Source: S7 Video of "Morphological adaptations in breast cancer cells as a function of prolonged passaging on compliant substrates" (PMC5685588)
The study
The authors grow two human breast cancer cell lines, MDA-MB-231 and MCF-7, on collagen-coated polyacrylamide gels of different stiffness or on rigid tissue culture plastic (TCP, about 3 GPa). They ask whether prolonged culture on a substrate affects attachment, proliferation, shape, spread area and spreading rate.

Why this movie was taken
It is one of three MCF-7 live-imaging conditions. Here cells kept on TCP were harvested with trypsin and seeded onto a soft gel (about 1 kPa, collagen I coated) without earlier culture on gel. The other two conditions are TCP cells on a rigid collagen-coated control surface, and cells passaged on 1 kPa gel seeded onto a new 1 kPa gel. Single panel, transmitted light (called brightfield in the methods, phase contrast for other figures), 20X objective, no fluorescent marker. Imaging began right after seeding; the methods state one image every 15 s for 5 h. This file has only 35 frames, so its frame interval and total span are unsure. No clock or scale bar is visible in the first and last frames.

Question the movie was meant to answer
What do the shape and spread area of MCF-7 cells taken from TCP do in the first hours after seeding on a soft gel?

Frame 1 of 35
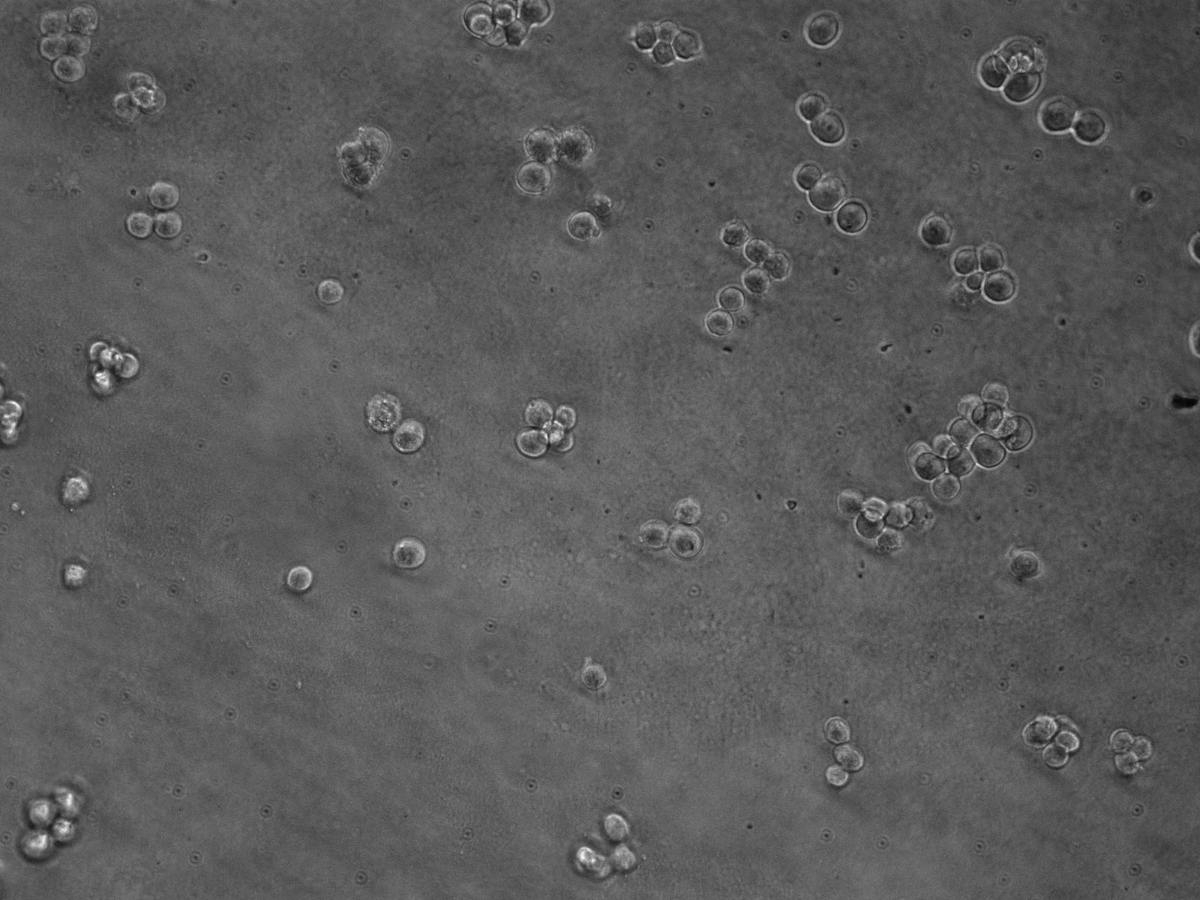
MCF-7 cells are epithelial breast cancer cells that normally grip two things: neighbouring cells through E-cadherin junctions, and collagen I through β1 integrins such as α2β1. On a rigid surface, integrin binding normally lets actin polymerisation push out a thin lamella, while myosin pulls on the adhesions; matrix resistance helps those adhesions grow and hold. A gel of about 1 kPa yields under that pull, so in many cell types adhesions stay small and spreading is limited. The experiment asks whether cells conditioned by plastic, a million-fold stiffer, still spread when they meet this compliant collagen.

The cells are now in the unspread, post-trypsin state. Most are smooth spheres with a sharp refractile rim and no lamella, as expected when cortical tension rounds a cell that has little or no anchorage. Few are alone: most sit in pairs, short chains or clumps of up to a dozen, probably from incomplete dissociation or early re-aggregation, which one frame cannot separate. Contacts are mostly narrow, but a group of four near the upper edge already shares straight, polygonal borders, so it may be a piece of epithelial sheet that trypsin did not fully separate, or simply cells pressed together. A few cells have coarse, beaded margins, among them one of the central pair, perhaps from blebbing or harvest damage. Attachment itself cannot be judged yet.

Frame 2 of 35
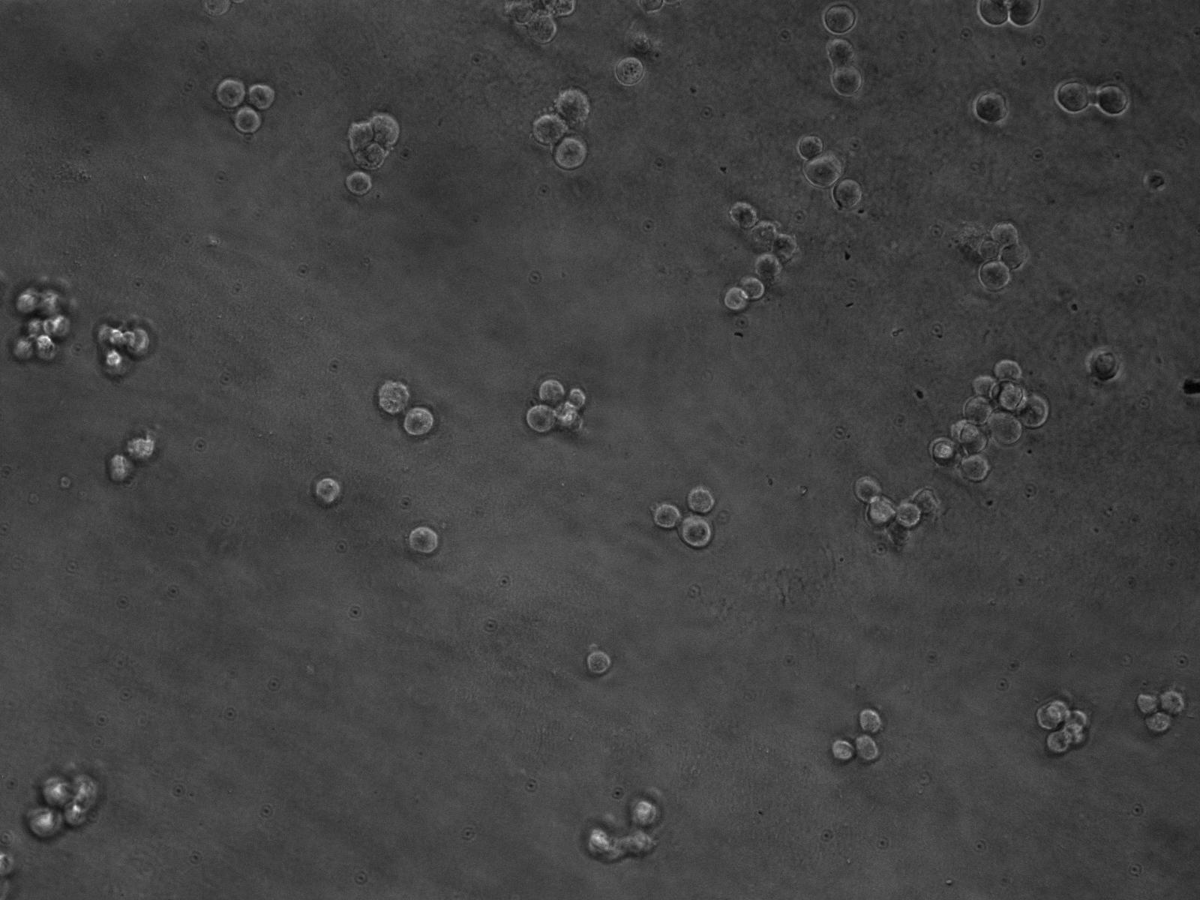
The cells are now sorting into those that hold to the gel and those still loose, and none has begun to spread. Many groups in the middle of the field shift together by less than a cell diameter, close to the shift of nearby debris. This is probably field drift, so these cells may be weakly tethered, or simply resting. Others appear to travel several diameters in roughly the same direction, including a trio that also turns. A shared heading with no protrusions argues for fluid carrying unattached cells, not for crawling.

Contact between drifting cells probably adds to aggregation: a single cell now lies beside a clump, and two separate granular cells appear to have come together. A chain of three has folded into a triangle, so its links are flexible, though no flattened junctions show E-cadherin-driven compaction. Edges remain round and without lamellae; any integrin binding to collagen has not yet overcome cortical tension.

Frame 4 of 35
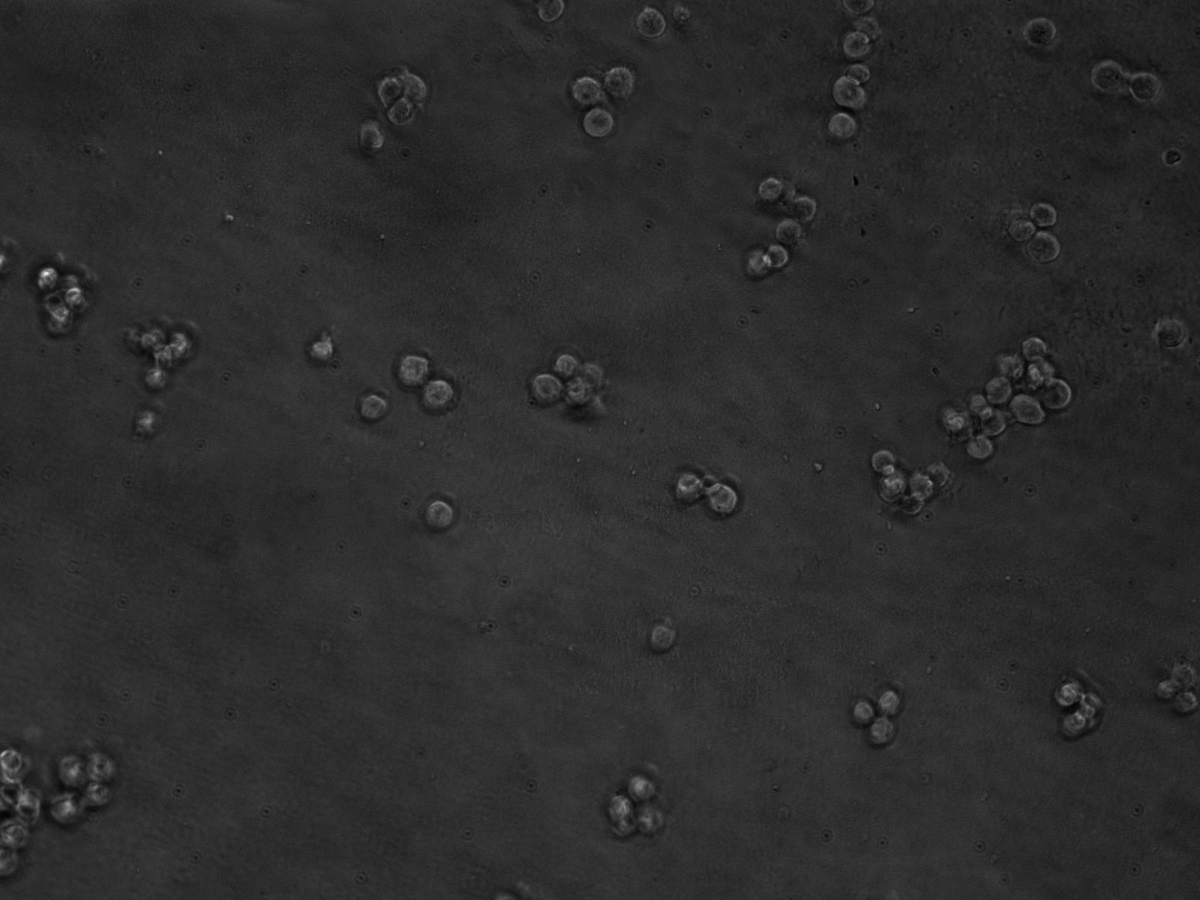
Gel-facing adhesion still has not produced spreading. Cells that move only with the field, such as the large aggregate and a central pair, keep rounded bodies. A few others look oval or slightly angular, perhaps from early cortical remodelling or tilting, but none shows a clear lamella.

Unanchored cells keep travelling. One trio leaves the field, a loose clump enters at the opposite edge, and a single cell moves beyond the field's shift to lie near the central pair, probably carried by fluid.

Encounters do not guarantee adhesion: the two granular cells have separated again, so their earlier meeting was only passing contact, not the aggregation I suggested. Other groups rearrange while staying together. A bent chain has folded into a compact cluster, and one trio now shows two main bodies with a small one between them, possibly because cells overlap. Such pivoting suggests point-like contacts, before any broad E-cadherin junctions, though junction proteins are not visible here.

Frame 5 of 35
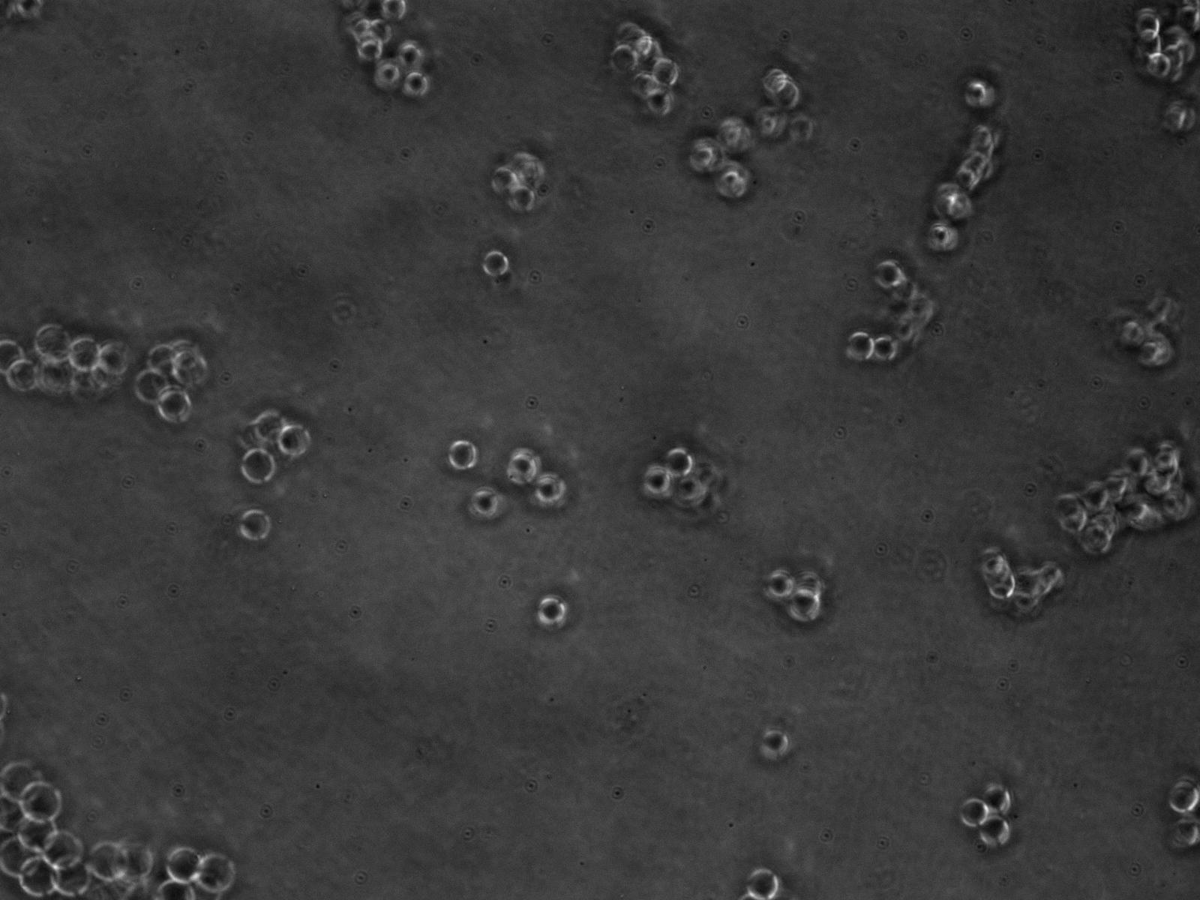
Most of the population holds its arrangement without spreading. The central pair and its neighbour, an isolated cell below them, the lower trio and the large right-hand aggregate all shift together by several cell diameters, so this is movement of the field, not migration. Their preserved spacing fits weak tethering to the gel, but resting cells in still medium would look the same.

A few cells change position relative to this shared shift. One single cell ends up about a cell diameter farther from its upper cluster, and another lies closer to the central group. They probably roll or drift, since neither shows a protrusion.

Focus has changed too. The left-hand clumps, which looked coarse a frame ago, resolve into smooth, separate spheres, so their graininess was optical, while some right-hand groups blur. Ring-like outlines and dark centres are likewise focal effects, not cytoplasmic remodelling. This does not explain the beaded margins of cells that were in sharp focus at the start, where blebbing or harvest damage remains possible. The rounded outlines still show no lamellae, suggesting that cortical tension continues to dominate over integrin-supported spreading.

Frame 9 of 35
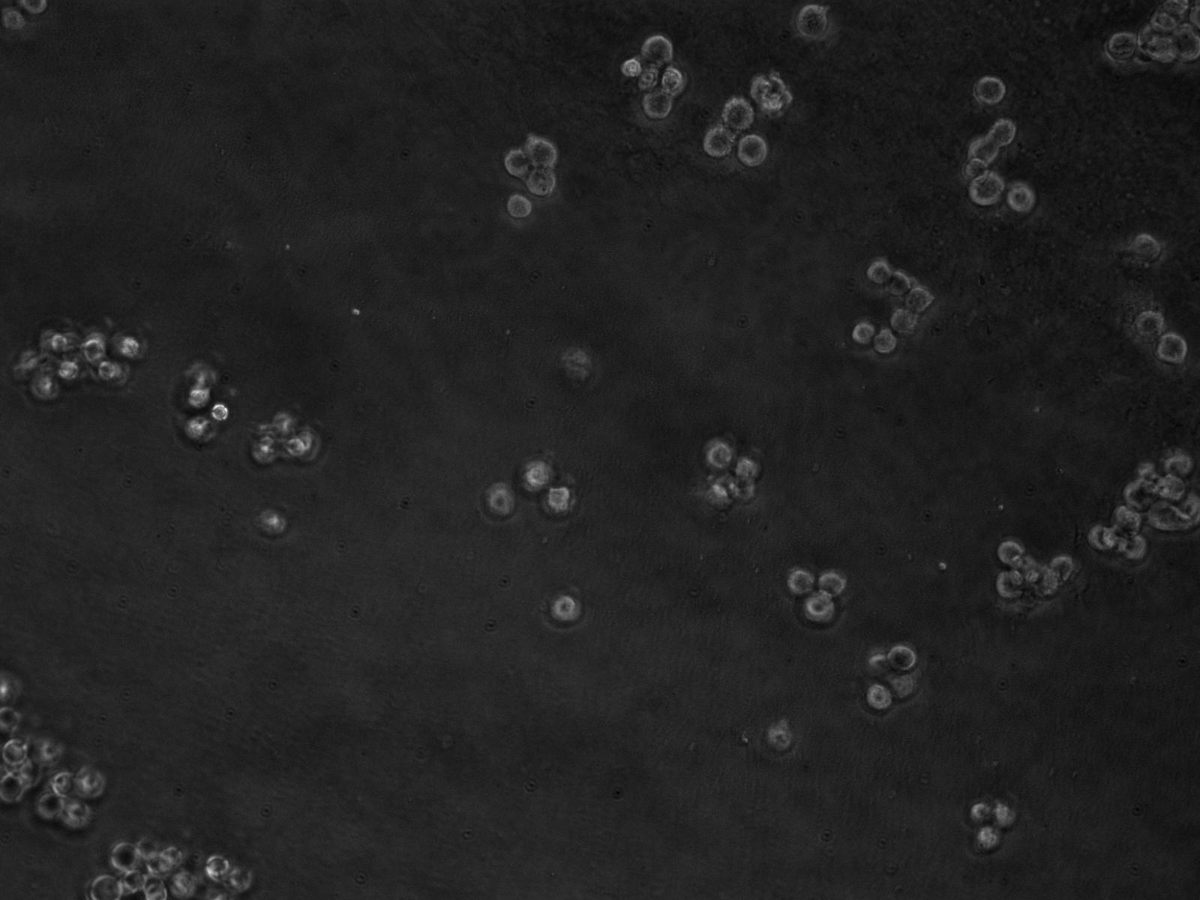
MCF-7 cells are still adhering more to one another than to the gel. One single cell meets the cluster above it midway through this interval and remains beside it, while the chain near the upper right keeps its members as its end cell swings from the tip to the side. Such pivoting fits narrow, flexible contacts, though two cells farther up that chain now share a broader boundary, perhaps an early E-cadherin junction or simply overlap.

Anchorage remains uneven. A loose cluster travels steadily inward by several cell diameters past a nearly stationary single cell, and one member of the central foursome leaves and stays blurred, probably suspended above the gel. The remaining trio holds position, so weak attachment is plausible.

A few cells, including one in the right-hand aggregate, look angular or teardrop-shaped, perhaps from cortical contraction or contact with neighbours. No cell develops a sustained lamella. Sharper focus reveals grainy interiors, so the apparent fuller discs cannot be read as increased spread area.

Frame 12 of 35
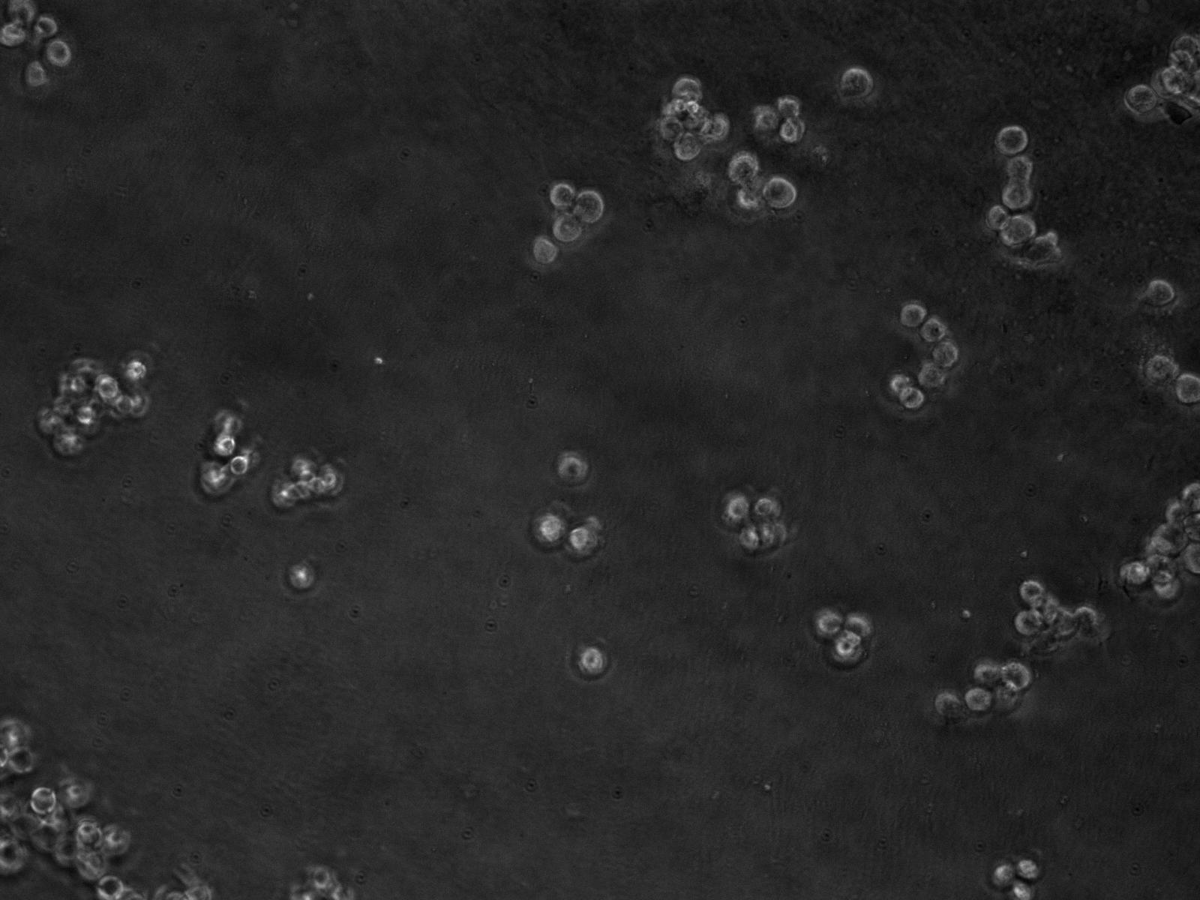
The MCF-7 population is still aggregating faster than it anchors. A single cell below the lower right group travels several cell diameters relative to the shared field shift, catches up with a loose foursome and stays at its end, while the foursome itself moves toward the neighbouring aggregate. Neither shows a leading lamella, so fluid or rolling probably brings them together.

The central trio undermines my earlier suggestion that it is weakly attached: its members rearrange until one sits apart, above the other two. In the curved chain, the two end cells overlap and then reappear turned, and a broad-looking middle contact narrows again, arguing against junctional compaction there. The dumbbell pair in the upper right chain does persist, so stable E-cadherin adhesion remains possible.

The granular body near the upper trio resolves into three rounded cells, so it was a small clump. A few aggregate edges look tapered or crescent-like, but most cells remain rounded, with no clear integrin-supported spreading on the soft gel.

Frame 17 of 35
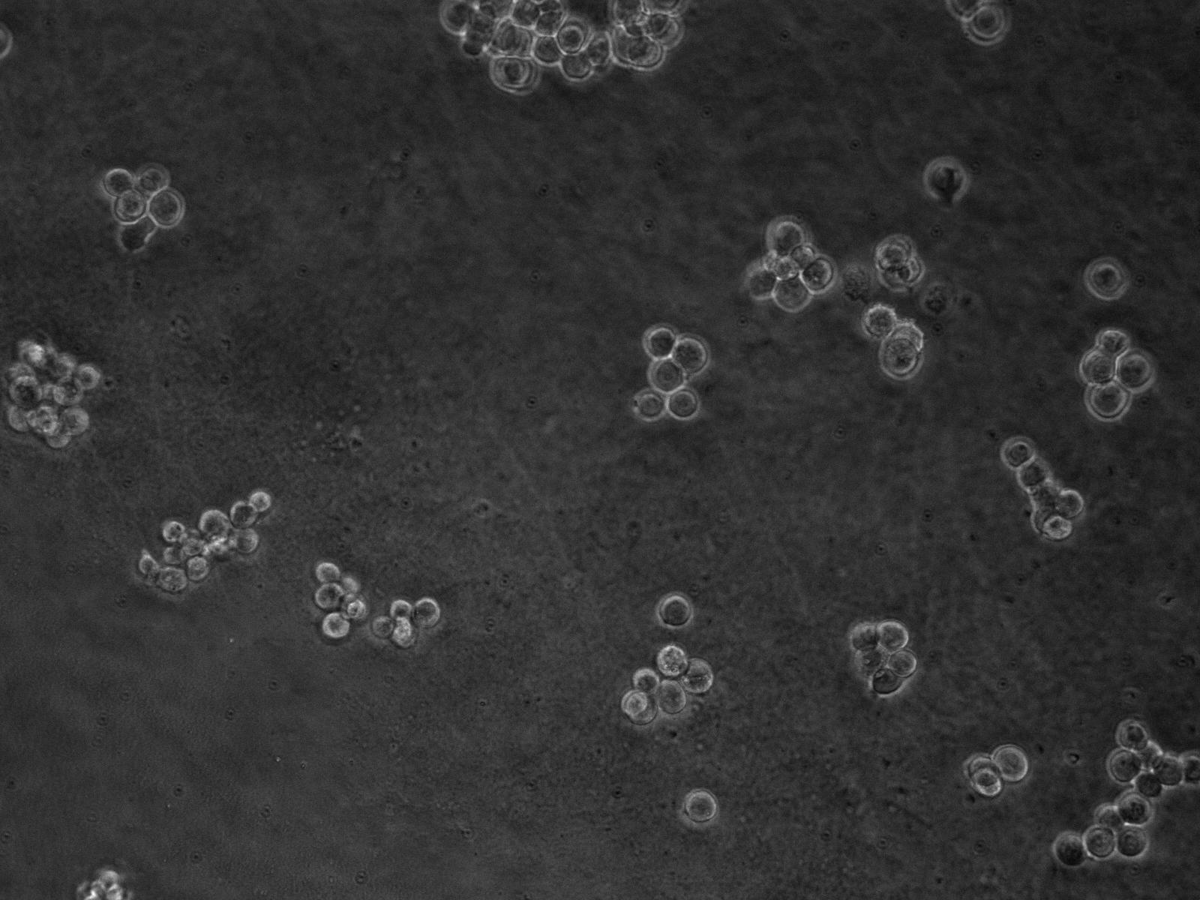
The MCF-7 cells are still joining one another while their gel-facing surfaces stay rounded. A loose clump crosses several cell diameters in early steps, slows near the central pair and joins it, so capture at contact seems to outpace spreading. A lone cell takes a similar heading and probably becomes the fifth member of the upper-central cluster. Neither shows a lamella, which favours fluid transport over crawling. At lower right, the loose chain now touches the neighbouring aggregate.

Weak links also fail or fold: the end cell of the upper-right chain separates while the rest collapses into a compact cluster. Its dumbbell pair is no longer recognisable, weakening my case for a stable junction there. Several clusters now show straighter shared borders, perhaps early E-cadherin adhesion, although refocusing also sharpens them.

One cell beside the upper cluster has a beaded margin, possibly cortical blebbing. The large shared shift between the last two frames is field movement, not migration.

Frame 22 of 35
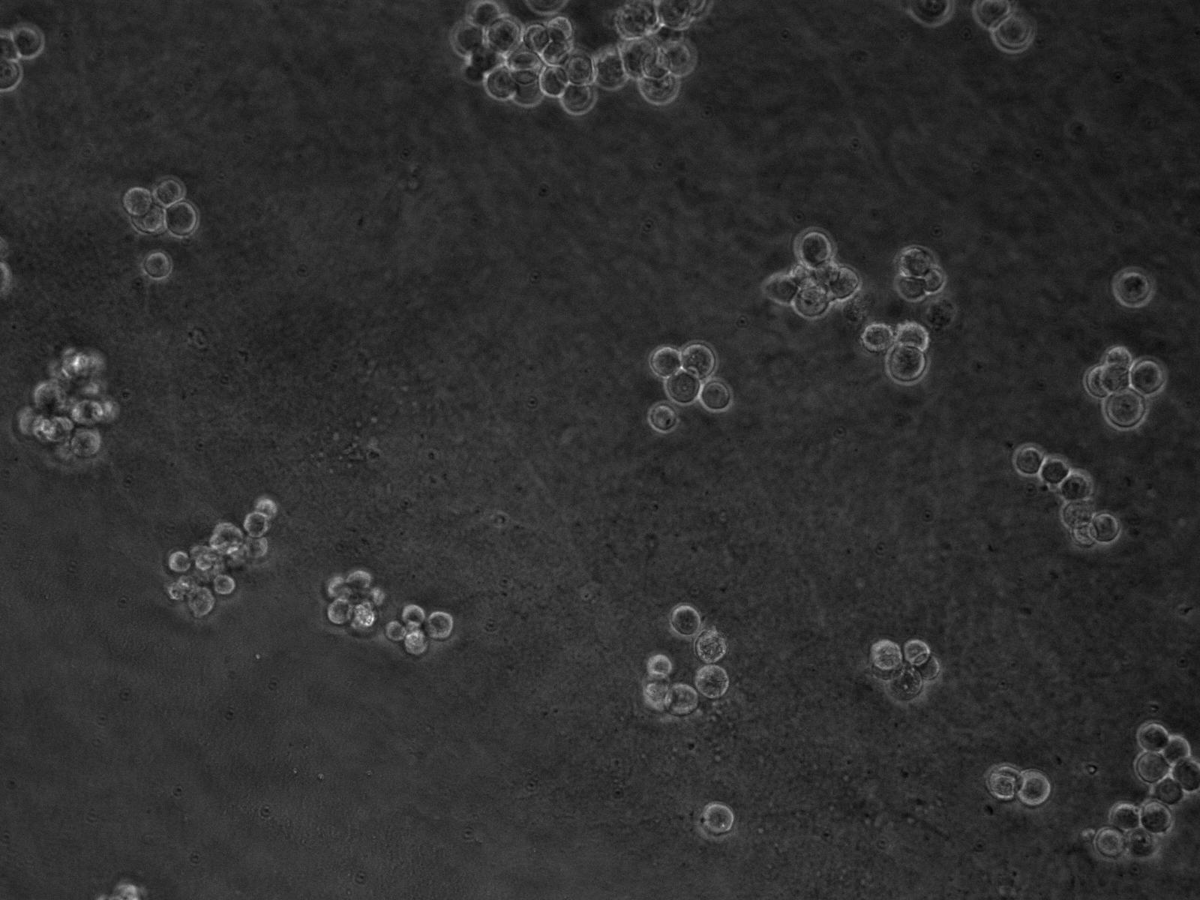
Cell–cell links are still turning over faster than MCF-7 cells commit to the gel. The upper-left group sheds its lowest cell to about a cell diameter away, and the central five loosen as one end cell separates. The lower-central cluster opens into an arc that reaches the formerly lone cell above it, while the chain to its upper right unfolds into a string of beads. That reversible folding argues against tightening E-cadherin junctions, although some members do keep short, straight borders.

A lone cell travels several cell diameters against the shared field shift without a lamella, probably suspended in moving medium.

Below the upper-right clusters, an overlapping pair resolves into three cells, two with beaded margins that persist. This strengthens the case for cortical blebbing, from high contractility or harvest damage. One member of the neighbouring cluster becomes pointed, perhaps a first protrusion or merely deformation by its neighbours. Elsewhere, rounded outlines still show no spreading.

